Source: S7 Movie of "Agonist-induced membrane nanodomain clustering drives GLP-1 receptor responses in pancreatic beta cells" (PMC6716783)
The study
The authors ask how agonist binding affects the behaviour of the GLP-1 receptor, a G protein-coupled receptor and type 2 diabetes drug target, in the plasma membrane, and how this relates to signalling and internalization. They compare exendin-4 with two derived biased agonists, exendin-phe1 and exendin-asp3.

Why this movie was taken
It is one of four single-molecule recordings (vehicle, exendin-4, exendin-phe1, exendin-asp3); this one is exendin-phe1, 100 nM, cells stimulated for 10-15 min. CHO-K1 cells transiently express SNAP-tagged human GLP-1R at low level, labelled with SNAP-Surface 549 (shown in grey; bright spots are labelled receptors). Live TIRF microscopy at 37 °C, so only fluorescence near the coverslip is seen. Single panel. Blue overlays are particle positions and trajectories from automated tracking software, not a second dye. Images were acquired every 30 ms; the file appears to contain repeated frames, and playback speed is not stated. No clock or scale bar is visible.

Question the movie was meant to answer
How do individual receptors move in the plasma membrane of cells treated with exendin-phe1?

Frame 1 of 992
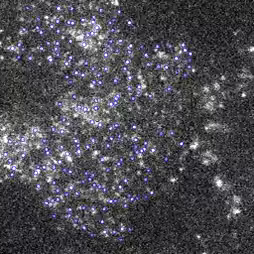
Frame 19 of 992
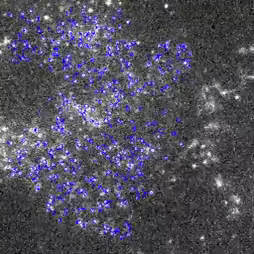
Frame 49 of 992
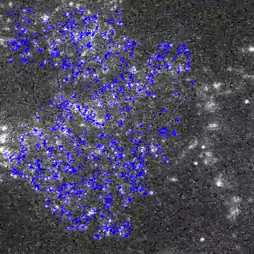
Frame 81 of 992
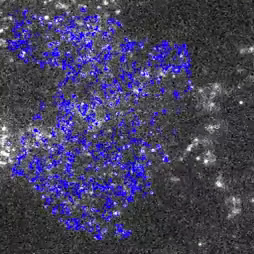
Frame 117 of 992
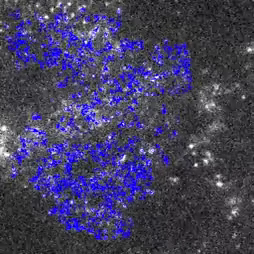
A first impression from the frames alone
Receptors stay widely mobile despite 10-15 min of agonist, beside a small fixed fraction. From frame 19 the tracks fold and spread with no common direction, and by frames 371, 601 and 991 they cover broad continuous areas, while a few spots stay in place. In other work a strongly internalizing agonist clusters the receptor and slows it. My summary comparison with the sister recordings put this cell near vehicle and far from exendin-4 and exendin-asp3. Inference: receptor occupancy by an agonist need not immobilize the receptor. Slowing may follow arrestin or clathrin engagement or nanodomain clustering. The caveat is one cell per condition, with different crowding, and crowding can join tracks and inflate the area they cover.

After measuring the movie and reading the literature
Weak agonist exendin-phe1 leaves receptors mobile
In the one cell filmed with exendin-phe1, GLP-1 receptors wander about as they do in the one untreated cell, while they barely move in the one exendin-4 and one exendin-asp3 cell; the source paper already reports this from thousands of tracks.

The claim needed several tests that one movie cannot supply. No ligand is imaged, there is one cell per condition, and the fixed fraction could not be measured. Within those limits, the observation is real in 1 of 1 exendin-phe1 cells. Its blue tracks join into large areas, as in the vehicle cell, while those of the exendin-4 and exendin-asp3 cells stay as small islands.

Dense tracks merge, so painted area cannot measure movement. I therefore asked how fast the grey pattern of spots changes. At eight steps, correlation had fallen to 0.43 of its one-step value in the exendin-phe1 cell, against 0.44 in vehicle, 0.92 in exendin-4 and 0.86 in exendin-asp3. With 90 spots in every movie, the matching persistence ratios were 0.30, 0.26, 0.69 and 0.57. Fixed objects outside the tracked cell kept 0.80, so the method can see stillness in this noisy movie.

Some results weaken the size of the contrast. Added noise lowers absolute persistence in exendin-asp3 to the same value as the exendin-phe1 cell, and only the decay over time still separates them. In never-painted pixels the ratio is 0.66 against 0.93 and 0.87, and in the dimmest quarter 0.49 against 0.82 and 0.71. Bright fixed structure in the slower cells thus contributes. The order never reversed. The exendin-phe1 cell was near vehicle, not shown identical.

The interpretation is partly supported. Potencies of exendin-F1, taken to be the same peptide, are below 100 nM in HEK293 cells, so many receptors may be occupied, but brief binding remains a rival. Normal mobility because receptors fail to cluster is an untested cause, in line with the near absence of clustering and internalization reported for this ligand. An arrestin explanation is weakened by Fig 3, where arrestin loss did not significantly change exendin-4 clustering or uptake, though diffusion was not measured there.

The paper already reports the finding. Fig 6D shows this cell and Fig 6E puts its diffusion curve nearly on vehicle. Immobile receptors were 12% with exendin-phe1, 14% in vehicle, 77% with exendin-4 and 64% with exendin-asp3, from 6,100-11,000 trajectories per group. S6F Fig, with the further breakdown, was not available. Agonist slowing of PTH1R is a known opposite case. What is left is a two-colour test of whether the mobile receptors carry ligand. The reader described the intended result of the movie correctly, so I score it low.

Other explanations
1) Low occupancy or brief binding of a low-affinity ligand, so most tracked receptors are empty: for, the paper calls it low-affinity; against, potencies below 100 nM elsewhere. About 30%; may act together with the main explanation. 2) Low efficacy of the bound receptor at recruiting transducers (mini-Gs 10%, beta-arrestin-2 15% of exendin-4): a version of the main explanation, not separable here. 3) Crowding and joined tracks: true of the painted area, but grey-pixel decay with matched spot number gives the same order. 5% as full cause. 4) Noise or scaling: explains the low absolute persistence almost entirely, but not the time decay. Less than 5% as full cause. 5) Brighter cells with fixed background, pits or near-surface vesicles: explains part of the contrast, since it shrinks in dim and never-blue pixels. 10% as full cause of the movie contrast. 6) Survivors after uptake of slow receptors: unlikely as uptake is virtually absent. Less than 5%. 7) Cell-to-cell variation: not excluded from the movies; made unlikely by the paper's trajectory numbers, although the number of cells was not seen in the passages read.

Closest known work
PMC6716783 (opened; the source): same movie, same observation, quantified. Nothing in the observation is left as new; only direct imaging of ligand on the mobile receptors is left. PMC8346945 (passages opened): exendin-F1, taken as the same ligand, has low mini-Gs and arrestin recruitment and little internalization; no diffusion seen in passages read. PMC11615292 (passages opened): PTH1R loses mobility drastically on PTH; same type of measurement, other receptor, opposite outcome. PMC12925471 (passages opened): TIRF clustering with GLP-1R C-tail mutants; no diffusion seen. PMC12808597 (passages opened): oppositely biased agonists and cAMP; no receptor diffusion seen.

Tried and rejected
Absolute spot persistence as a measure of mobility: rejected, because noise alone brings exendin-asp3 down to the main movie's lag-1 value. Cap of 150 spots as density matching: rejected, replaced by 60 and 90. Painted area as mobility: comparative only. Immobile fraction from the correlation plateau: rejected, static background contaminates it. Counting fixed spots in time averages: blue hides the lower cell late in the movie. Diffusion coefficients from the decoded file: not attempted, overlay covers the spots and no pixel size is given. The dim-half noise control is too scattered to use at the highest noise (SD 0.14-0.22). Five searches found no independent exendin-phe1 diffusion paper.

